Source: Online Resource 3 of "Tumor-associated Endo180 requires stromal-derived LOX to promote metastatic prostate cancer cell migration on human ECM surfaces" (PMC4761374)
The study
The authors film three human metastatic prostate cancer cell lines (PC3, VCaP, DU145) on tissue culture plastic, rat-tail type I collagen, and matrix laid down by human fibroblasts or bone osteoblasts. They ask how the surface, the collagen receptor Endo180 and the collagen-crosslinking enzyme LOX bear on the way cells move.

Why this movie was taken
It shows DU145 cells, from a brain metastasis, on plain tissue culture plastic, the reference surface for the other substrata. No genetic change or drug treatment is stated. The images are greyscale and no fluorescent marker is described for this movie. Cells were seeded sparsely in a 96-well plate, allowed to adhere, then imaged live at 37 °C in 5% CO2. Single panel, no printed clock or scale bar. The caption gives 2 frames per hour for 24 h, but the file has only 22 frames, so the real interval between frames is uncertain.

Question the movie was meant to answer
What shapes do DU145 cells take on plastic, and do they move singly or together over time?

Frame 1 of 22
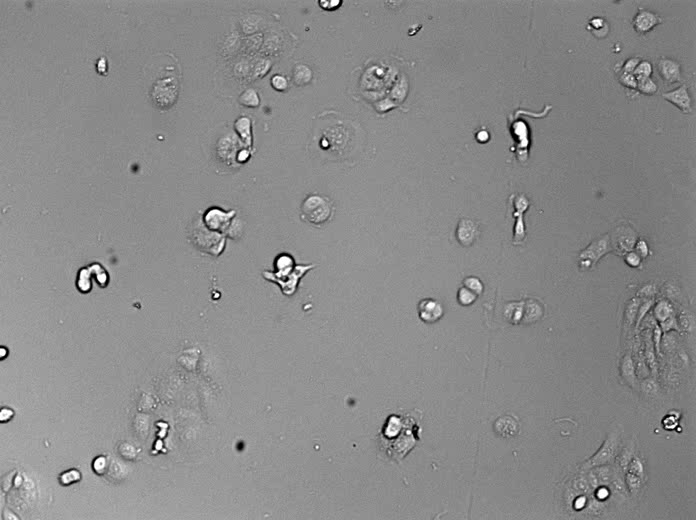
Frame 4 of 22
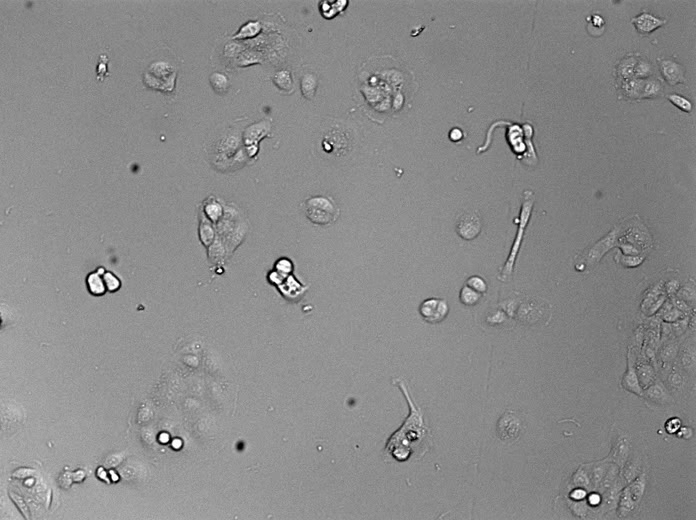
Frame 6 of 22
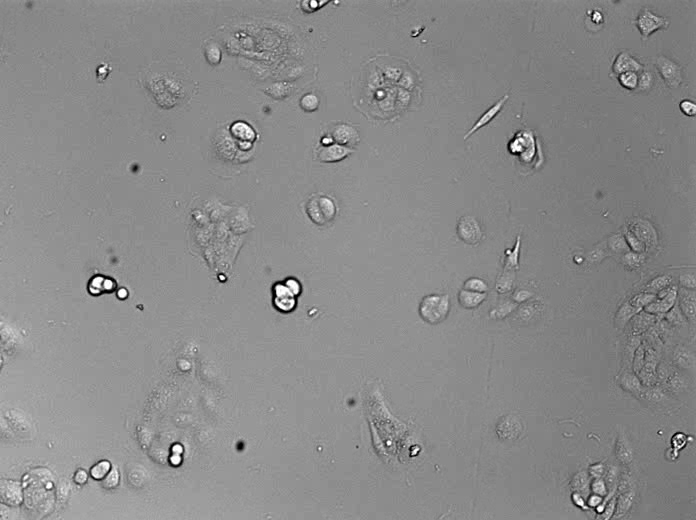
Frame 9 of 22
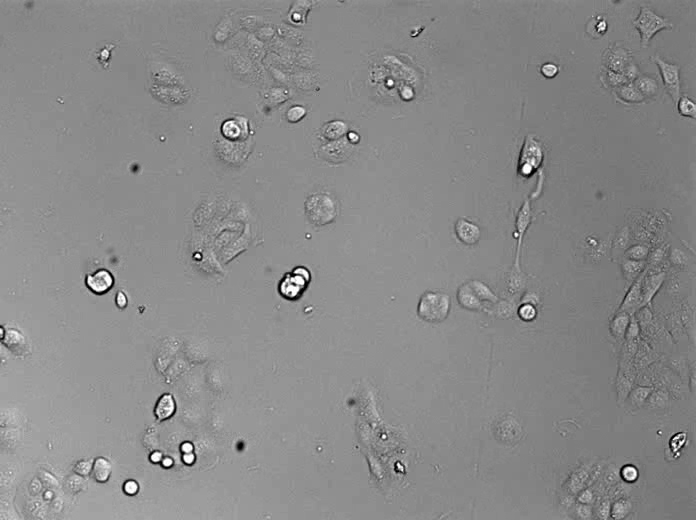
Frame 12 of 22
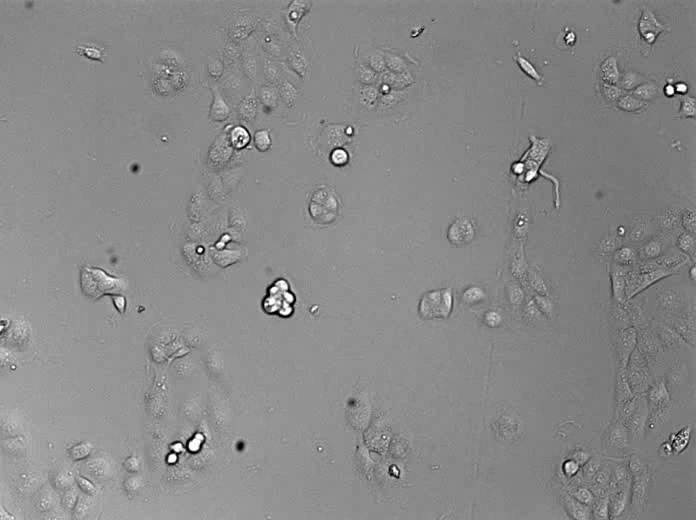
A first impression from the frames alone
Internal borders of a small disc colony appear to turn while its outline stays circular and in place. The border between the two halves lies roughly crosswise in frames 1-4, is tilted in frame 5 and is near upright in frame 6. After the halves round in turn (frames 7-8), a four-compartment pattern appears whose cross or Y changes orientation between frames through 22. The disc barely travels. Coherent rotation of doublets and small confined colonies is known in other epithelial cells. Here there is no micropattern, so cell-cell adhesion alone may confine the cells. Inference: motile activity may be spent on turning inside the group, which would explain cells that look active yet do not migrate. Coarse sampling cannot give direction or speed, and neighbour exchange could look like rotation.

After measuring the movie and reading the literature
A two-cell prostate cancer disc turns in place
On plain plastic, one pair of touching DU145 prostate cancer cells probably turned together by about a quarter turn without travelling, and one of three other readable groups in the same movie turned too, which is a behaviour already known in other epithelial cells.

The decisive test, labelled nuclei filmed every few minutes, cannot be run on this movie. Two checks also went partly against the claim. When the doublet's next frame is mirror-reversed it matches almost as well as the true one, and once better (0.72 against 0.69), so texture matching mostly reads the border. And the brightest half of the disc stays near the upper right throughout.

What remains is this. Two touching DU145 cells form a disc about 30 pixels across. The border between them lies still at about 30 degrees in frames 1 to 3, then moves to -26, -40 and -70 degrees, about 100 degrees clockwise in three intervals. The same detector on a still doublet wanders over only 26 degrees. Dust on the plate is fixed. The granular cell shifts from below to the lower left, and the smoother cell stays on the other side of the border in five of six frames. The centre moves under three pixels. I think the cells turned as a unit, at about three chances in four.

After frame 6 the claim weakens. Both cells divide, frames 9 to 14 mostly wobble, and a second turn in frames 18 to 20 is ambiguous because a four-part pattern looks alike every quarter turn. The outline is not always circular.

Of four readable compact groups in the movie, two turn. The other is a rosette turning counterclockwise; its steps in frames 4 to 6 exceed both the unrelated-group and the mirrored controls, while one earlier step is marginal, one fails, and it reverses slightly at frame 7. A doublet and another disc barely turn. In five other movies I found no clear case, though only two offered groups to measure.

Turning in place is seen; its cause is not tested. The idea that turning explains poor migration is unsupported, since the still groups do not travel either. The frame interval is uncertain, so no speed is given.

The source paper classes these cells as grouped and plots mode and velocity. I found no mention or plot of turning in the text searched or in Figs 2, 3 and S1. The nearest paper opened shows freely growing T84 carcinoma colonies rotating in either direction when small and round. Paired keratinocytes are reported to rotate, by the title of a paper I did not read. What is left as new is the cell line and one brief two-cell example, so this is an ordinary case of a known behaviour.

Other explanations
1. Stage or camera rotation: excluded by fixed specks, still neighbours and opposite senses. Below 0.01.
2. Focus, shading or border redrawing without cell displacement: contrast varies between frames; the brightest half staying near 25-65 degrees and the high mirror scores favour this. Against it: three same-direction steps and granules changing side. About 0.12.
3. Pre-mitotic rounding or unequal cell shape change shifting the border: division follows in frames 7-8, so this may contribute at frame 6. About 0.1 as main cause.
4. Division geometry or rearrangement among four cells: about 0.6 for the changes after frame 6.
5. Passive turning by flow or a neighbour: no visible contact; opposite sense of the rosette argues against flow. About 0.03.

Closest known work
NEAREST OPENED: PMC9943890. T84 colon adenocarcinoma colonies expanding freely without a pattern rotate as discs; small round clusters rotate, large irregular ones do not; clockwise and anticlockwise equally likely; direction persists. Same: carcinoma line, no pattern, small round groups, either direction. Differs: cell line, larger clusters, 10 min sampling, persistent turning. Left as new: only the cell line (DU145) and a two-cell example with a brief bout.
PMC6904747 (opened): cites Tate 2015, 'Rotation is the primary motion of paired human epidermal keratinocytes', the closest doublet case by title; that paper was not read.
PMC10259515 (abstract in search, a check, not opened): sibling hair-cell pairs rotate up to 180 degrees in zebrafish.
PMC4686989 (abstract only): model of coherent angular motion under confinement.
Searches aimed at DU145 or prostate rotation found no matching paper.

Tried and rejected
Whole-field phase correlation for drift: jitters because cells move; specks used instead. Polar correlation as independent proof for the doublet: rejected after the mirror test. Brightness direction as a cell-identity marker: did not follow the border. On a single cell the correlation gives arbitrary angles at peaks of about 0.45-0.6, so weak or tied peaks were not read as turns. A total rotation over 21 steps and a rate per hour were rejected (four-fold ambiguity; 22 frames where 30 min over 24 h would give about 48). In the still left disc one step, 3-4, reads +66 but at a near-tied peak (0.52 vs 0.49). VCaP pair A had some -22 to -28 steps, below or near what I would call turning; VCaP group C and the DU145 trio were unreadable.

